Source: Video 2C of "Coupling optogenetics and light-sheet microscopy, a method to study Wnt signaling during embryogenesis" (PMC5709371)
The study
The authors fuse Armadillo (Arm, the Drosophila β-catenin) to the light-responsive protein CRY2 and mCherry, and use blue light together with light-sheet imaging to study Wnt signaling in living Drosophila embryos.

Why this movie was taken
It is a comparison embryo without the CRY2 fusion. It expresses Arm tagged with EGFP (a MiMIC protein-trap line; no arm mutation is mentioned). Green is Arm-EGFP, so brightness reports where Arm protein is and how much there is. One whole, dechorionated embryo in agarose is shown in a single panel, long axis vertical; which end is anterior is not labelled. According to the methods, images are maximum intensity projections of light-sheet z-stacks (1 µm steps, 20x objective). The printed clock runs from 00:00 to 16:35 hr over 200 frames, so about 5 min per frame. Time zero is the start of the movie; the embryo's age then is not stated. No scale bar.

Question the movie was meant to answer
How does an embryo carrying Arm-EGFP develop under the light-sheet microscope, and where is the Arm-EGFP signal over time?

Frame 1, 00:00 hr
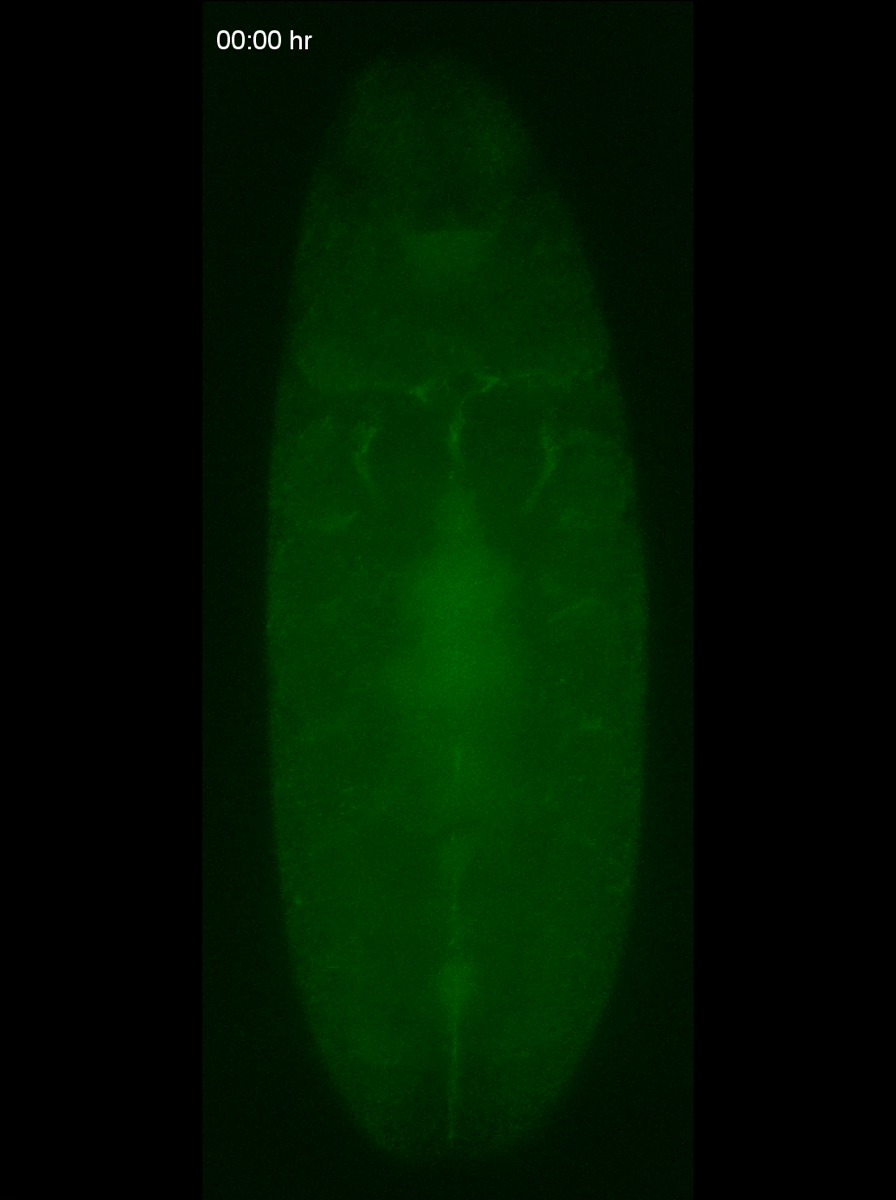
Armadillo, the fly β-catenin, does two jobs in this embryo. At adherens junctions it links E-cadherin to α-catenin and so to actin, helping epithelia hold together as they fold. In the cytoplasm, a destruction complex normally keeps its level low; Wingless (Wnt) signaling stops that degradation, so Arm accumulates, enters nuclei and, with TCF, switches on genes that pattern the segments. Here Arm carries EGFP but no light-responsive CRY2, so the embryo provides a comparison for development and Arm distribution under light-sheet imaging.

The embryo is well past gastrulation. A rounded cap at one end with a brighter patch behind it resembles the clypeolabrum and stomodeum, so this is probably a ventral view, head uppermost, of an extended germ band near stage 11. Faint, widely spaced creases already cross the flanks. Arm-EGFP is weak overall but concentrates in a transverse fold behind the mouth region, in paired curved creases just beyond it, and along the ventral midline. The fold lies near where the cephalic furrow formed, but that furrow unfolds without trace [PMC12527948], so these lines are more likely boundaries of the gnathal (jaw) segments. The paired creases could include salivary-gland invagination. Infolding stacks junction-rich apical surfaces, which probably brightens the lines. The broad midline glow may be internal tissue or yolk autofluorescence; it cannot be read as Wnt-stabilized Arm, and nuclei are not resolved.

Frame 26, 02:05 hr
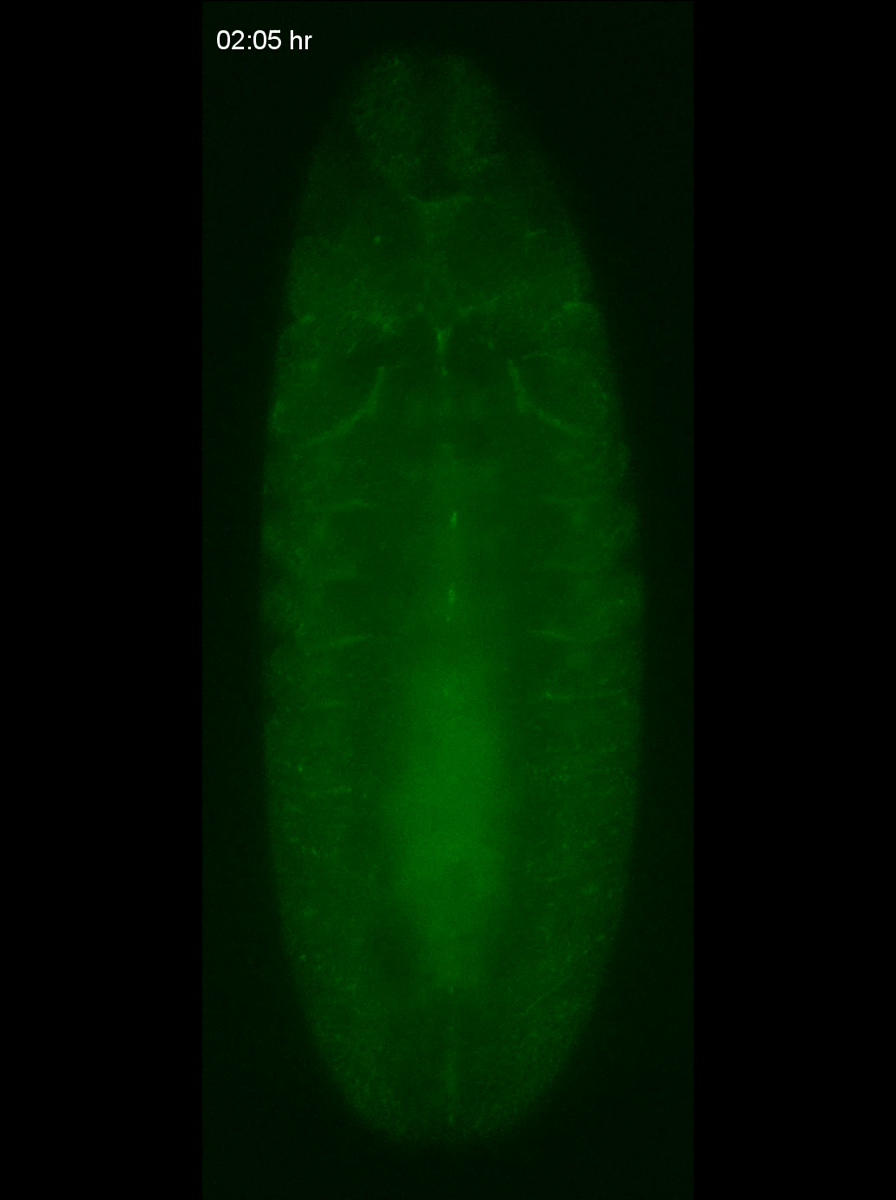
The germ band is retracting. It had been folded over the tail onto the back, and now its segments travel forward along the ventral side while new ones probably come round the posterior pole. Arm-EGFP in the grooves tracks this: grooves in the middle of the trunk advance by about 14% of the embryo's length, those farther back by nearly a quarter, and the gap between neighbours shrinks from about 10% to 6% of the length. The segments are thus shortening and packing together as they move.

The grooves also sharpen from front to back into a bilaterally matched series. In other embryos, shallow, transient parasegmental grooves depend on Wingless and actomyosin at stages 10-11, and deeper segmental folds need Hedgehog from stage 12 [PMC5964650]; this is probably the handover. Brighter lines most simply report crowded junctions, since stripes of cytoplasmic or nuclear Arm are not resolved.

The transverse gnathal fold, continuous at 00:20, breaks up from about 01:00 as the jaw lobes reshape, and the paired creases splay outward around the lobes behind it. The stomodeal notch deepens. The midline line shrinks to spots and a posterior remnant. The main midline glow shifts tailward, against the germ band, while a small rear patch moves forward and merges with it by about 01:20; this fits displaced yolk or internal tissue better than Arm stabilization.

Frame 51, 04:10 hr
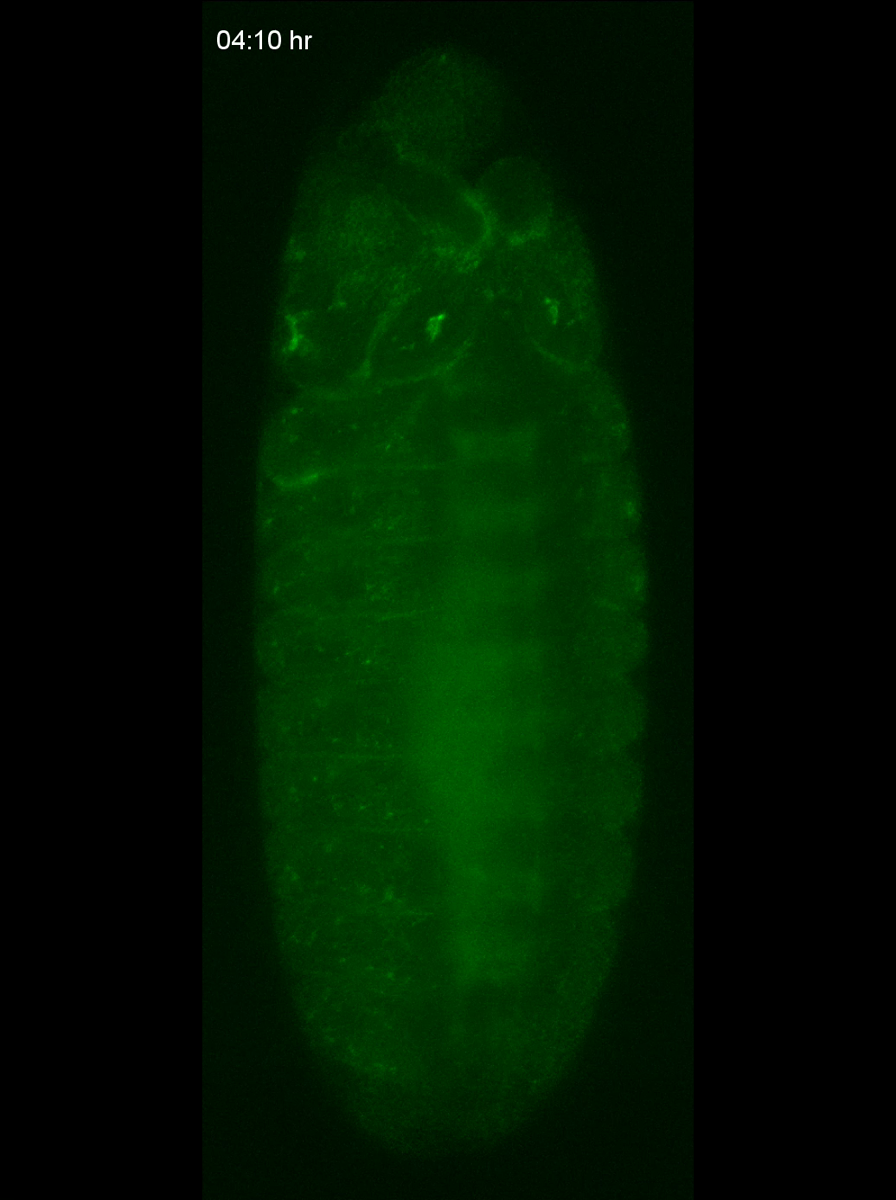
Germ-band retraction ends by about 03:00. The rear trunk grooves advance a further 4-5% of the embryo's length, stop together, and then hold nearly still, so the tail has probably reached the posterior end. The flank becomes scalloped as the grooves deepen; in other embryos such deep segmental folds need Hedgehog and are opposed by Wingless [PMC5964650].

The head is being reshaped too. Two compact Arm-EGFP clusters, faint at both sides behind the mouth by 02:45, brighten and approach each other steadily through 04:10, each enclosed by a curved lobe. These are probably labial lobes moving toward the ventral midline. The clusters may be constricted, junction-rich apices of invaginating or sensory-organ cells, so they need not report Wnt-stabilized Arm. A third patch appears at the embryo's edge later, and fainter paired patches appear in the segments just behind the labium by about 04:05.

The remaining midline line is nearly gone by 02:45, while the diffuse midline glow becomes segmentally banded and, behind the head, resolves into short crossbars. It is therefore probably not yolk alone: it may include the developing nerve cord, where Arm is known to occur in axons, or yolk partly masked by segmented tissue.

From about 03:10 the embryo rolls, exposing more of one flank; much of the apparent sideways head shift is this rotation.

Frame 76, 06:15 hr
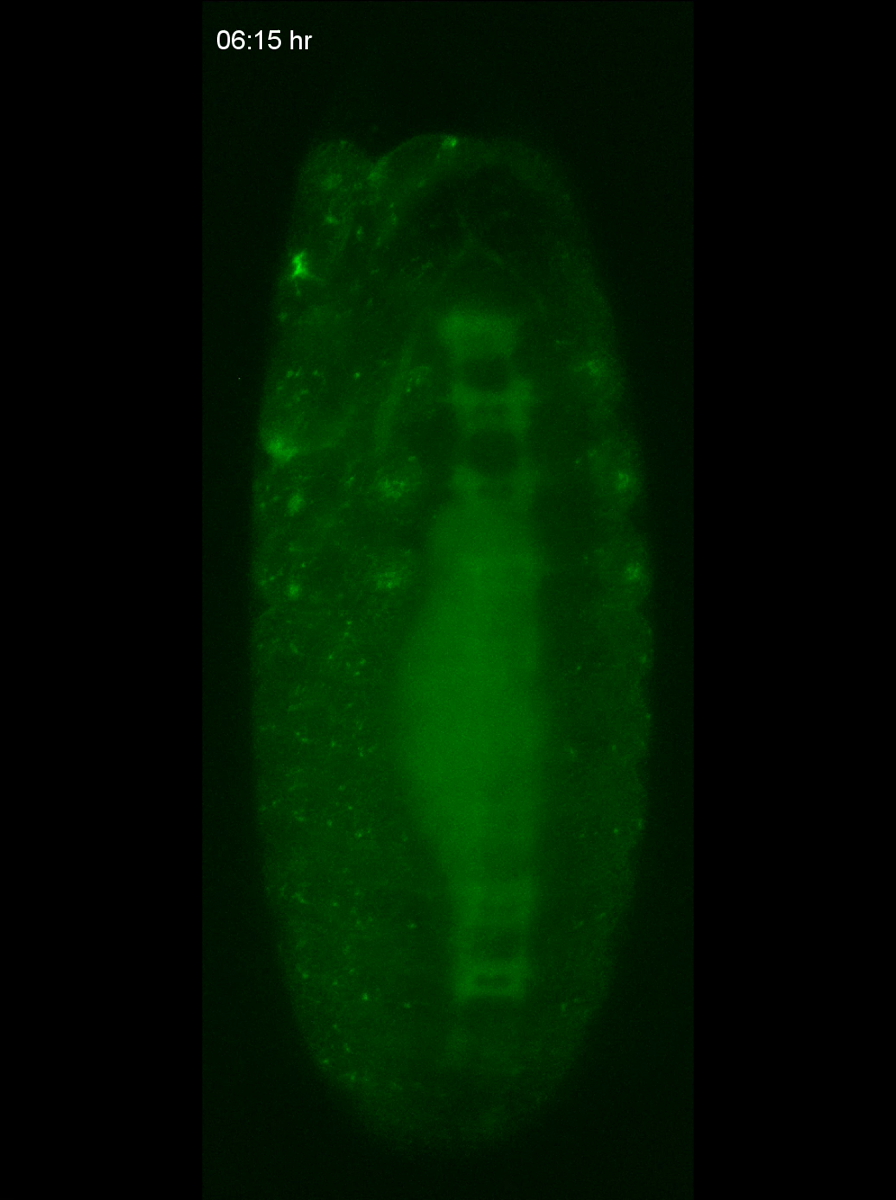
The embryo is undergoing head involution: outer head tissue folds inward while the segments behind it advance. The anterior projection, probably the clypeolabrum, shrinks through 04:50 and is gone from the surface by 05:10; in other embryos it pulls back from the front end at stage 14 [PMC3998915]. The labial lobes close on the midline, supporting their earlier identification, and their Arm-EGFP clusters converge and reach the anterior rim by 05:35. By 06:15 they are no longer a distinct pair, probably because they are turning into the mouth.

The nerve cord becomes clearer. Crossbars now enclose dark gaps, most sharply at both ends, and resemble commissures and connectives; this strengthens the case for Arm in axons. The broad mid-trunk glow hides this ladder and could still include yolk or midgut.

The faint paired patches behind the head strengthen into Arm-rich rosettes, probably leg primordia or sensory organs in thoracic segments. They stay nearly still until about 05:15, then the front pair starts forward, followed by the second and third, as though pulled from the head. A slender oblique streak appears beside the front of the cord, with a thin arch ahead of it. Trunk grooves fade as puncta persist, suggesting shallower folds rather than lost Arm. Nuclear Arm remains unresolved, so Wnt activity cannot be inferred.

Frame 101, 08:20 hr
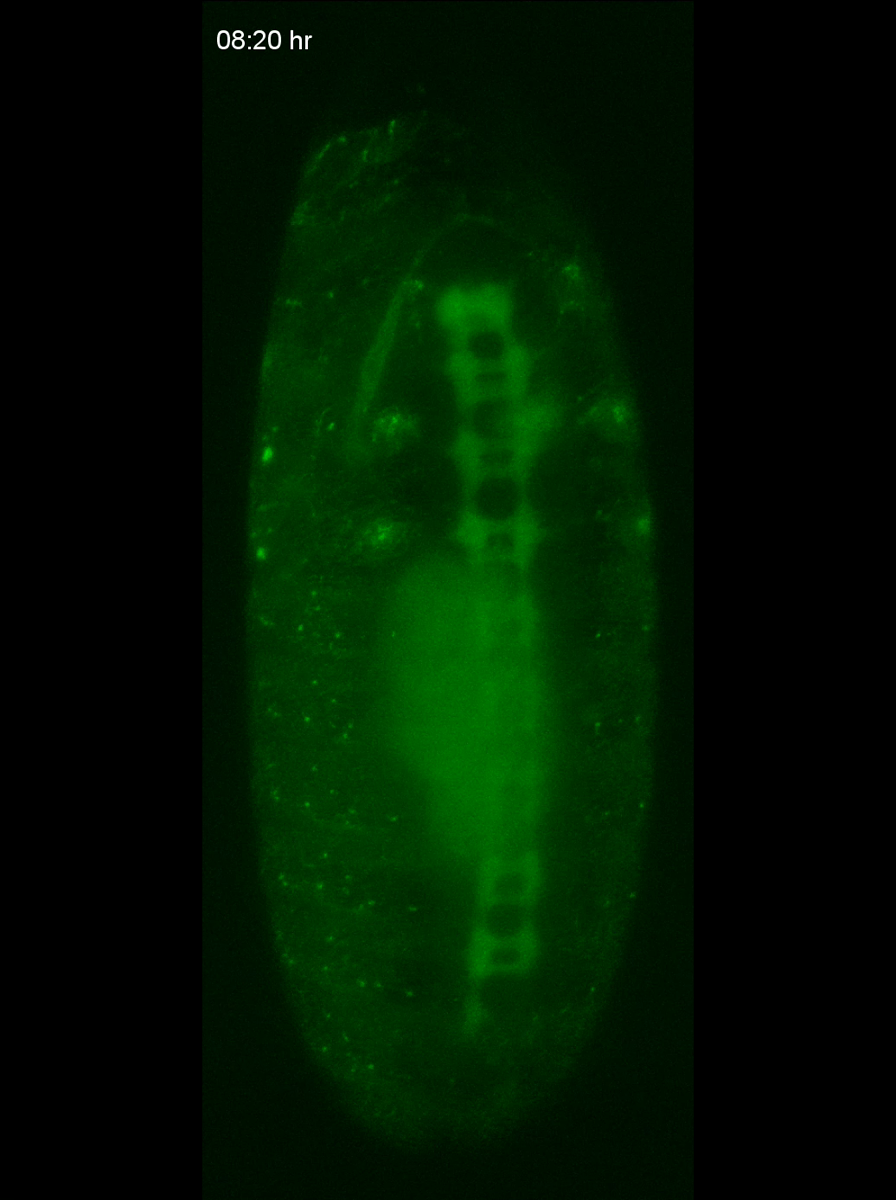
The thoracic epidermis is sliding forward over the nerve cord as head involution continues. Three paired Arm-rich rosettes advance on both sides, the front pair farthest, while the cord's anterior end moves much less. Involuting head tissue probably draws the epidermis forward, and the anterior notch is smoothed away by 07:20. The three pairs favour thoracic leg primordia or their sensory organs. The scalloped flank flattens too.

The nerve cord now shows repeated units: paired rungs enclosing a small gap, with larger gaps between units. These match anterior and posterior commissures joined by connectives, so Arm-EGFP is probably concentrated in axon tracts. The broad glow shifts toward one flank, exposing faint rungs at mid-trunk. It is thus a separate, deeper structure, probably midgut with yolk.

An oblique rod beside the anterior cord brightens and lengthens forward, joined to a thin midline arch. It is probably a salivary gland and its duct, with Arm in the tube's epithelial junctions. Wnt activity remains unreadable.

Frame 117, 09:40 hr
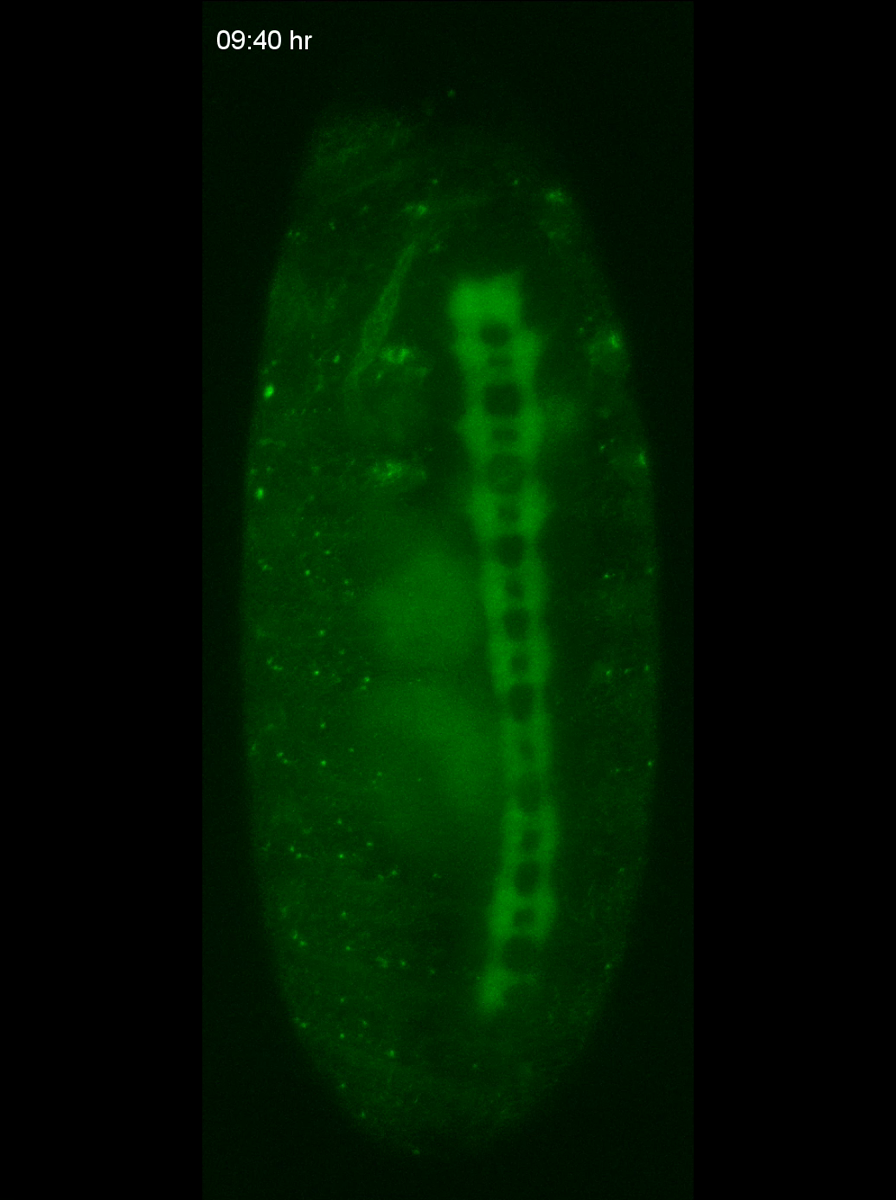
The midgut is now being divided into chambers. The deep glow, one elongated mass at 08:20, gains a waist by about 09:15 and is split by a transverse cleft at 09:40. This supports its identification as yolk-filled midgut and probably marks the central constriction, the first to form in other embryos, at stage 15 [PMC11977022]. There visceral muscle makes it, and it requires Wingless acting through transcription in visceral mesoderm. Here the signal shows the shape, not Wnt activity.

The glow also dims and withdraws from the midline, unmasking a continuous ladder of commissures and connectives from thorax to tail. The mid-trunk axon tracts were already faintly visible, so they have mainly been uncovered. From about 08:40 the rear commissures begin to creep forward, slightly outpacing the front ones, and the ladder shortens by about 3%: nerve cord condensation is probably starting at the tail.

The thoracic rosettes still advance relative to the cord, and the salivary gland shifts forward as its duct arch fades, consistent with continuing head involution. The abdominal epidermis has now joined this movement: sensory-organ-like clusters slide forward by about 5% of the embryo's length at mid-abdomen and 2% near the tail.

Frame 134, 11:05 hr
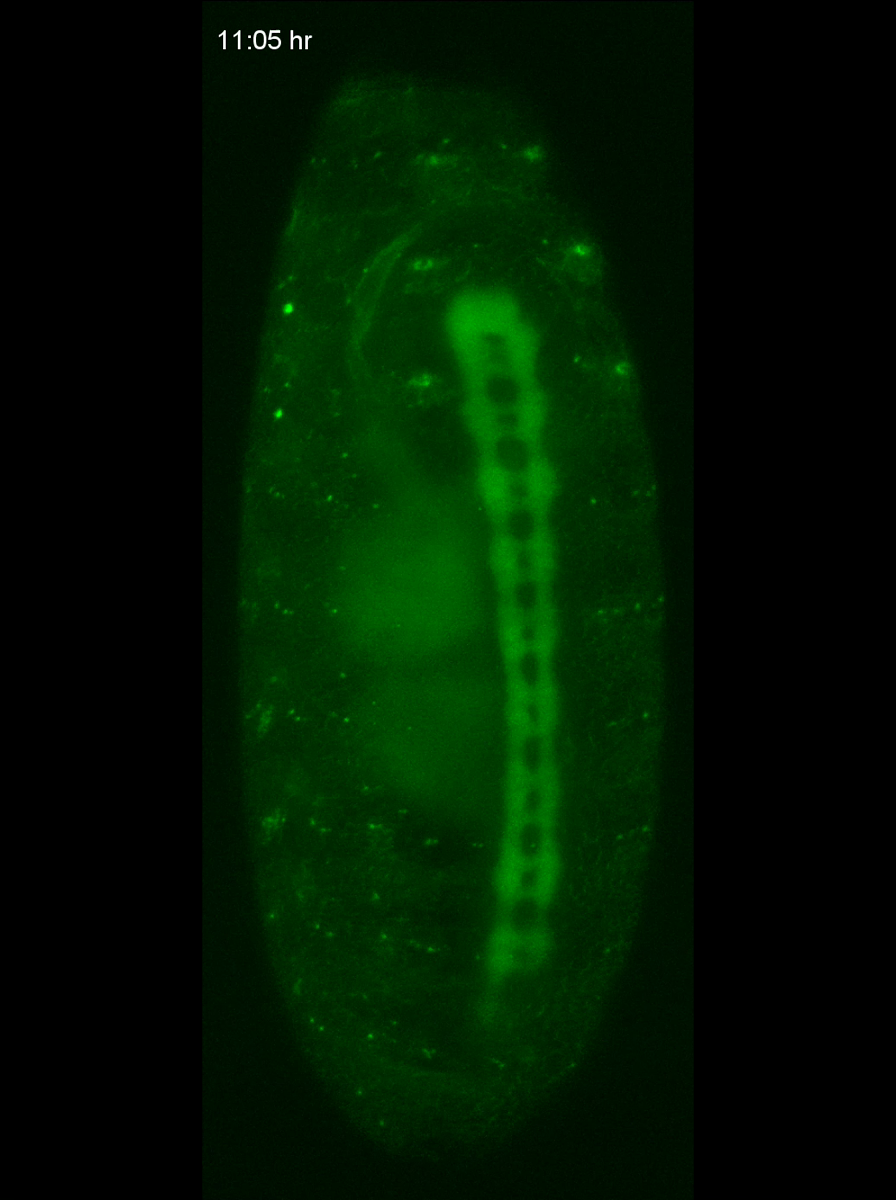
Nerve cord condensation is now at its fastest. The rear commissures move forward while the front edges slightly back, shortening the ladder by about 8% and narrowing its gaps; the foremost gap has visibly flattened by about 10:20. Opposed movement of the two ends argues against a simple shift of the embryo. In other embryos a first phase of about 3 h, from stage 15, shortens the cord mainly from the tail, and it needs collagen IV deposited by hemocytes [PMC10390342]. Brighter axon tracts could therefore reflect tighter packing rather than more Arm.

The epidermis slides forward past the cord, fastest at about 09:40-10:35, when the second and third rosette pairs cover about 6% of the embryo's length. They move farther than the first, so the tissue between the first two shortens as it nears the head. Mid-abdominal clusters advance almost as much, and those near the tail far less. The salivary gland bends into an arc, probably as its duct is drawn forward and gut tissue shifts around it.

The midgut's central cleft persists, the front chamber rounding while the rear one dims and shrinks. Transverse rows of Arm puncta and flank clusters sharpen after about 10:20, perhaps denticle-forming cells and sensory organs; their identity remains unresolved.

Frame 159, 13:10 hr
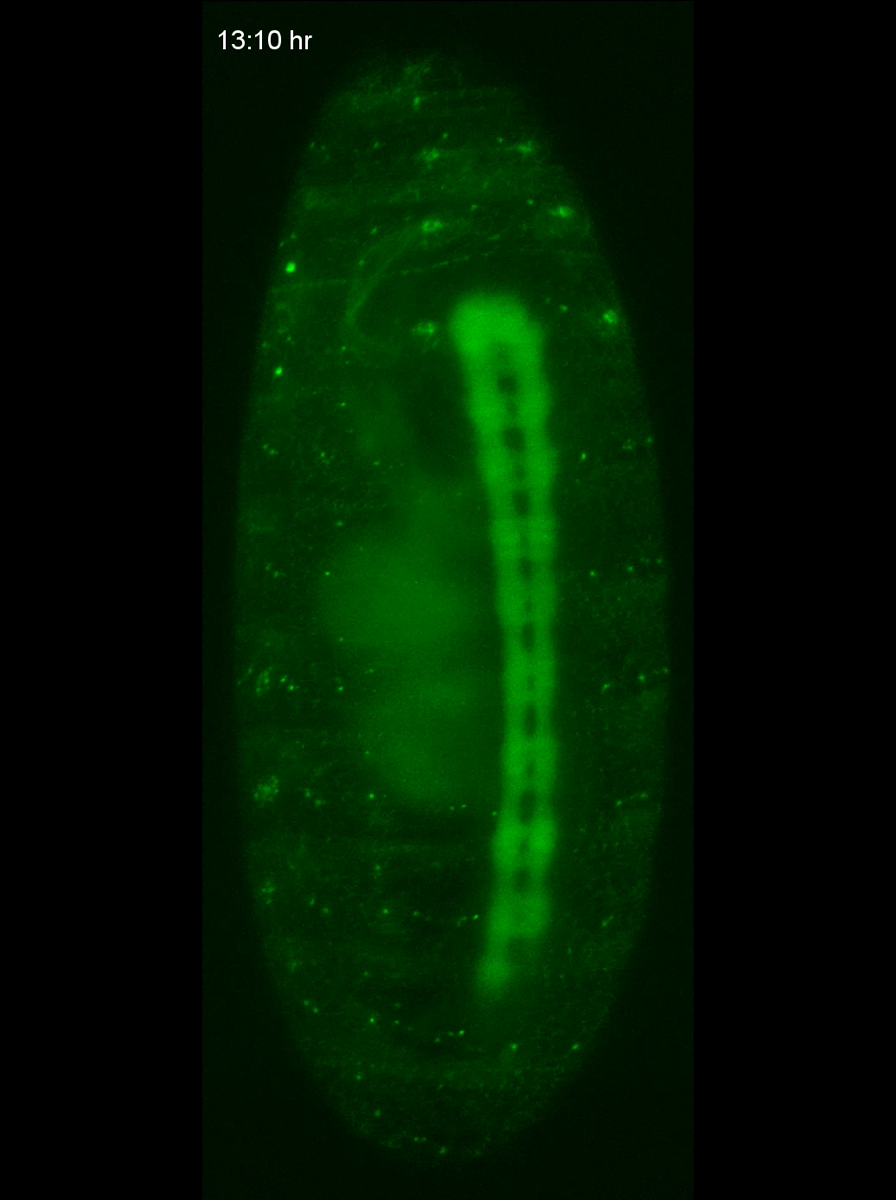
The nerve cord keeps condensing, now mainly from its rear and more slowly. The last neuromeres and the terminal tip move forward by about 5% of the cord's length while the front stays nearly fixed. The openings in the ladder shrink to slits or small holes, and the connectives look thicker and brighter, so neuropil is probably enlarging and packing together along the midline. That could raise Arm-EGFP brightness without raising Arm per axon.

Head involution seems to be nearing its end. The thoracic epidermis still moves forward, but the rosettes slow sharply between about 11:05 and 11:35 and creep after that. The foremost pair hardly advances while the two behind close on it, shortening the thorax against the head. The anterior end becomes more tapered, and the salivary gland is drawn forward into a more transverse, hooked arc without clearly losing signal. Fine rows of puncta ahead of the cord may be epidermal junctions or forming denticles.

The midgut's rear region gains an additional faint indentation, and a dim, narrower neck extends ahead of the front chamber, probably as further constrictions or looping divide the gut. Nuclear Arm remains unresolved.

